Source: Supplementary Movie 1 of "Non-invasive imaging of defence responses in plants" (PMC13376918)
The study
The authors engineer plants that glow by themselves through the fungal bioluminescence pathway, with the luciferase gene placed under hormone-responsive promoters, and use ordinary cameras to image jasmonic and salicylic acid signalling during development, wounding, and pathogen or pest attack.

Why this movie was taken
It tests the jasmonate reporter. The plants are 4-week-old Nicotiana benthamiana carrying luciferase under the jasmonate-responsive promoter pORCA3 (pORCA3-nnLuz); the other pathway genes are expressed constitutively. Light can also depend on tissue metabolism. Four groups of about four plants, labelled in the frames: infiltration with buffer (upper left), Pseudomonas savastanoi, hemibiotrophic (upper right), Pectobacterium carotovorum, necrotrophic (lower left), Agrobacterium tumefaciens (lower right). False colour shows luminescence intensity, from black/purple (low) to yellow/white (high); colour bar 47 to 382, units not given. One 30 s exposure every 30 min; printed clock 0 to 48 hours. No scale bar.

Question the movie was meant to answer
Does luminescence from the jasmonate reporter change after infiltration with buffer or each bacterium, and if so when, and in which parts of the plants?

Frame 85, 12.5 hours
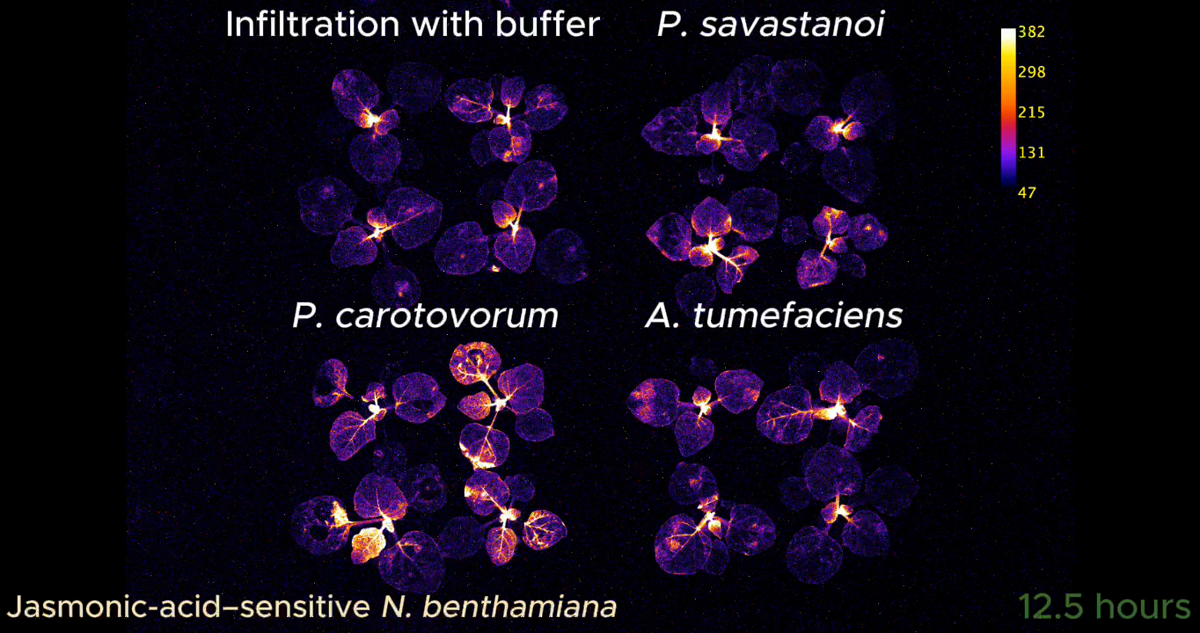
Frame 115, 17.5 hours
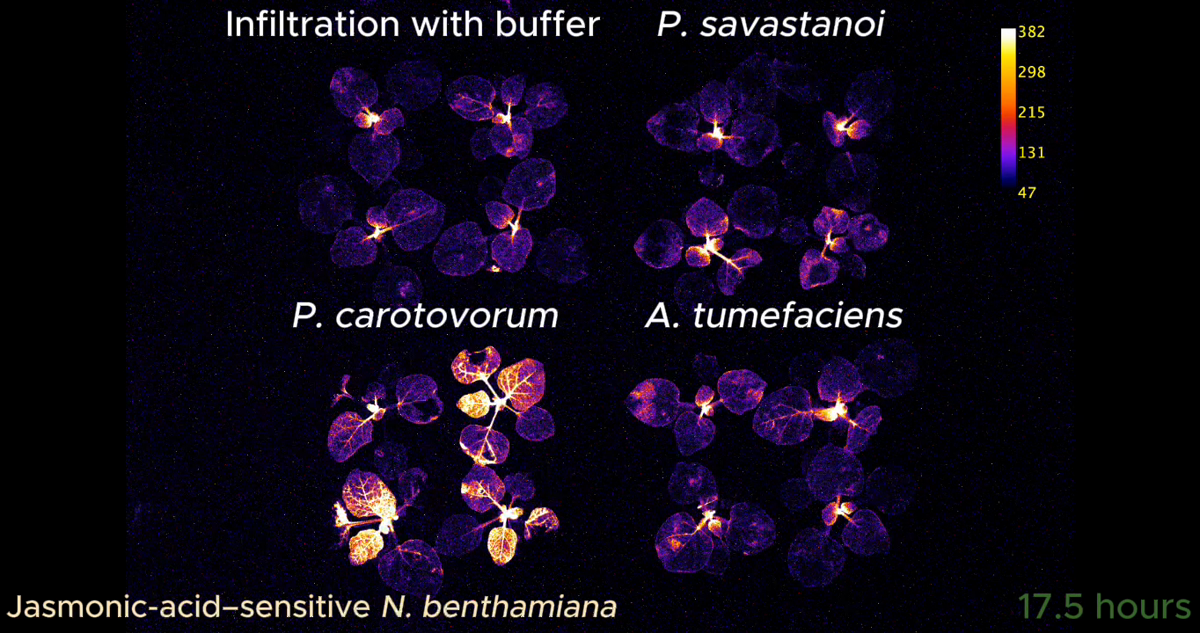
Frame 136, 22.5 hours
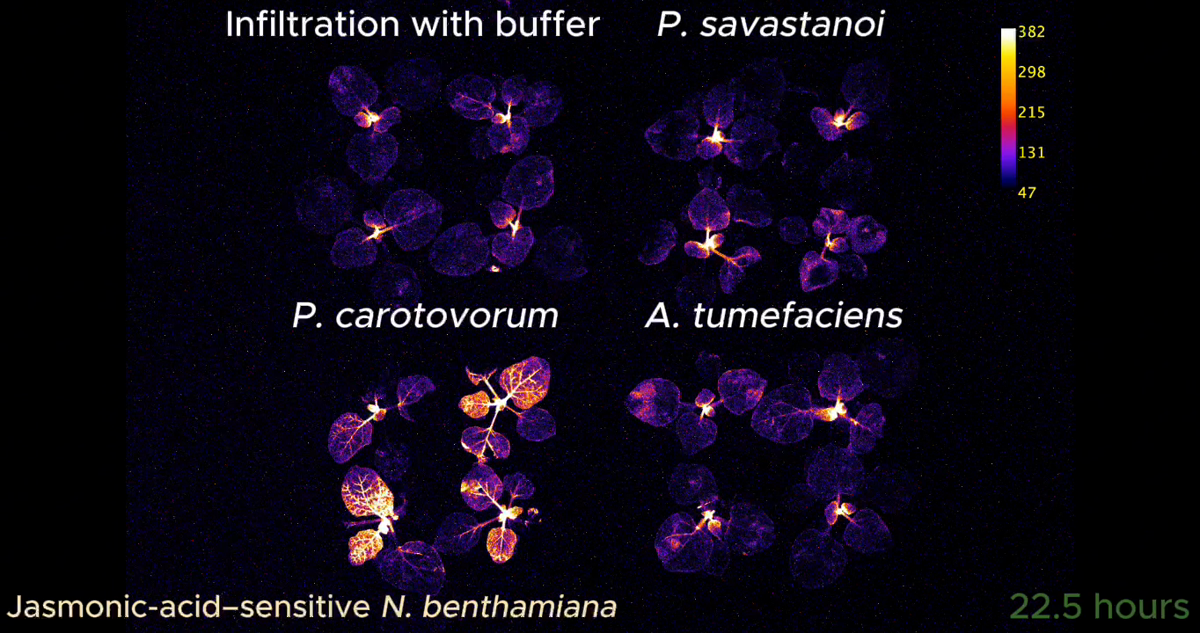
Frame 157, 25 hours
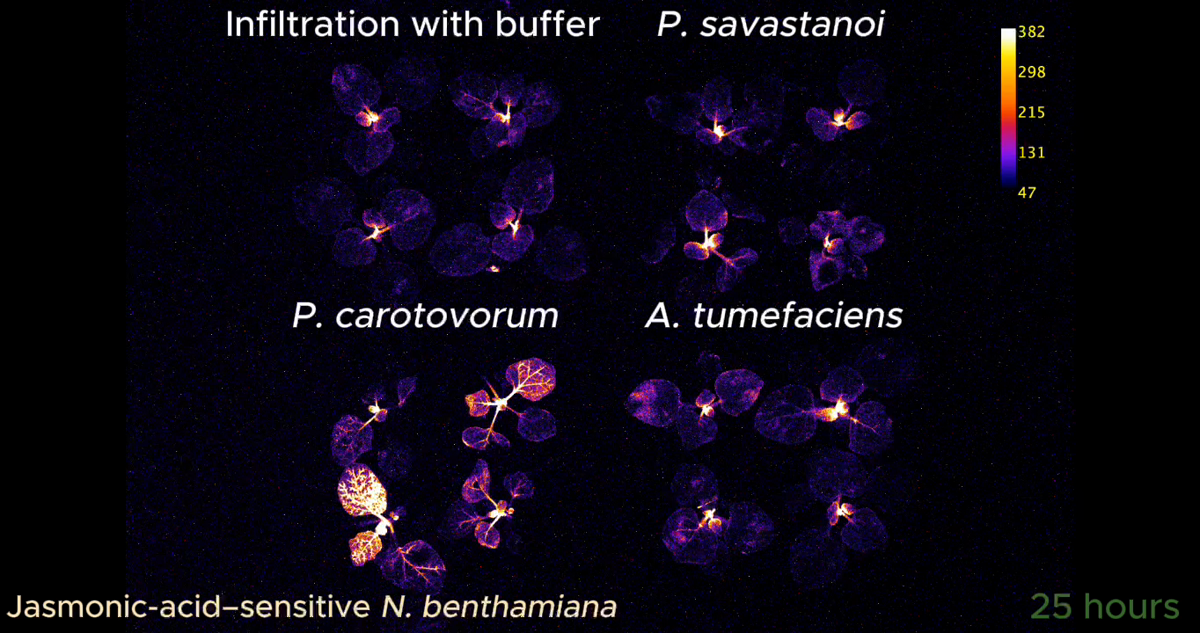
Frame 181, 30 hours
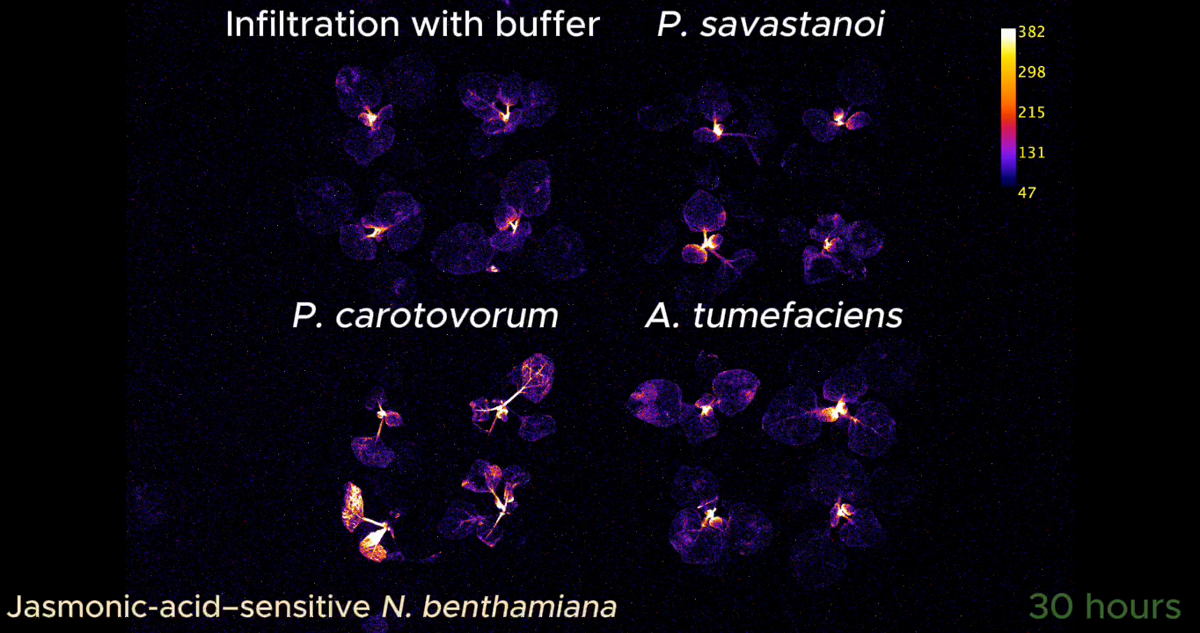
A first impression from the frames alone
Leaf recruitment is close to all-or-none within one plant. Frames show the petiole of the lesioned leaf and the crown becoming bright. The young leaf and the large leaf then light strongly by about frame 95, veins first in the large leaf. The oval leaf attached to the same crown stays dim throughout. Long-distance wound signals are known to favour leaves with direct vascular connections (established). Inference: light may be mapping the vascular connections of the rosette, although leaf age, sink strength or the route of bacteria in the xylem would also sort leaves this way.

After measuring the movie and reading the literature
Glow spreads unevenly among leaves after bacterial infection
In four glowing reporter plants given soft-rot bacteria, five of ten measured untreated leaves brightened about 8- to 24-fold, one about 7-fold and four less than 4-fold, and the three weak leaves that could be examined still lit up at their bases, so leaves differ strongly but are not simply on or off.

What cannot be tested comes first. The movie has no leaf numbers, dye tracing or bacterial counts, and nobody induced the dim leaves separately. The cause of the leaf-to-leaf difference is therefore open.

What is seen is clear. After soft-rot bacteria were infiltrated, untreated leaves of the jasmonate-reporter plants lit up about 12-14 h later. In the plant named by the first reader, the young leaf rose 9.2-fold and the large leaf 8.4-fold, veins first, while the oval blade rose at most 1.7-fold. So the observed contrast is right.

"All-or-none" is too strong. Over ten untreated leaves on four plants, five rose 8- to 24-fold, one 6.7-fold and four less than 4-fold. Blades alone thus look nearly two-class, which favours the first reader. But the bases of 3 of 3 testable weak leaves brightened, by about 4- to 6-fold in tracked measurements, and veins were visible in two of them. These areas are small and buffer leaf bases were not measured. In one plant two strong leaves reached half-maximum 4.5 h apart, so timing also varies.

Leaf age with a shared crown source is my leading explanation, at about 45%. Leaves dimmest beforehand gained least in absolute terms in 3 of 3 plants, but brightness beforehand predicts fold change only weakly (Spearman 0.60, p = 0.067), and the brightest leaf won in only 2 of 3 plants. Vascular sectors or bacteria in the veins remain possible.

The constitutive control adds a caution. There, 9 of 9 leaves on infected plants rose 1.55- to 3.2-fold, against 1.19- to 1.45-fold in 6 of 6 buffer leaves. Some brightening therefore does not need the jasmonate promoter. But an older-looking leaf rose as much as young ones, so this does not explain the sorting well, and an earlier version of this claim based on fixed areas has been withdrawn.

The source paper reports the systemic vein glow and plots it at 25 h, using another plant of this group. In the figures and passages opened it does not compare leaves. Its control figure skips the hours of the modest control rise. In Arabidopsis, wounding already gives leaf-by-leaf jasmonate patterns following vascular connections (PMC6218591), and young leaves are more inducible (PMC4399992). What is left as new is the continuous view in N. benthamiana during soft rot, for these four plants only.

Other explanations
1. VASCULAR CONNECTION (first reader), about 20% as main cause. For: veins first in the large leaf; precedent in Arabidopsis. Against: two infiltrated leaves on the named plant, so no single source; weak leaves do receive light at the base. Not tested.
2. LIGHT CHEMISTRY, unlikely (about 10%) as the main sorter, likely a contributor to brightness. For: 9 of 9 infected p35S leaves rise 1.55- to 3.2-fold against 1.19- to 1.45-fold in buffer. Against: an older-looking leaf rises 2.6-fold, inside the range of the young ones (2.2, 2.4, 3.2), so it does not sort leaves well; gain is far below 8-24-fold. In the narrower window (frames 70-79 to 88-103) only 3 of 9, all on one plant, clearly exceed the buffer maximum of 1.17.
3. BACTERIA IN VEINS OR CROWN, about 20% as main cause. For: strongly lit leaves later collapse. Against: weak leaves also wilt later; no counts.
4. REPORTER NOT WORKING IN WEAK LEAVES, <5%. Against: baseline light and base induction in 3 of 3 testable.
5. DISPLAY ARTEFACT, <5%: steady background, fixed bar.

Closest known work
Nearest: PMC6218591 (opened). In Arabidopsis, jasmonates and JAZ10 in single leaves after wounding leaf 8 follow vascular connections, including indirect ones. Same: leaf-by-leaf jasmonate pattern. Differs: 1 h wounding, extraction, numbered leaves. What is left as new here: continuous imaging in N. benthamiana under soft rot, with bases of weak leaves lighting while blades barely do.
PMC4399992 (opened): herbivore-induced enzymes and phenolics follow orthostichy, with induction outside it; young leaves more inducible. Differs: insects, Arabidopsis.
PMC4705309 (opened): Dickeya in N. benthamiana, regions within one leaf. Differs: no other leaves.
PMC7164954 (opened): autoluminescent N. benthamiana brightness varies with leaf age (younger dimmer). Differs: no infection.
PMC8657720 (abstract only): Pectobacterium atrosepticum emboli in xylem.

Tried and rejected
Strict all-or-none per leaf: rejected by base lighting in 3 of 3 testable weak leaves and one intermediate blade. My earlier claim that p35S young leaves rise 1.7- to 2.6-fold and old leaves less: withdrawn, because fixed ROIs were crossed by moving leaves; replaced by tracked values, where one older-looking leaf rises 2.6-fold. 'UR young left' and 'UR infil' ROIs of a check discarded. Spill from bright leaf: dark neighbours rise <1 unit. Group sums for other treatments contain title text, not used. Petiole angles judged by eye, not used.

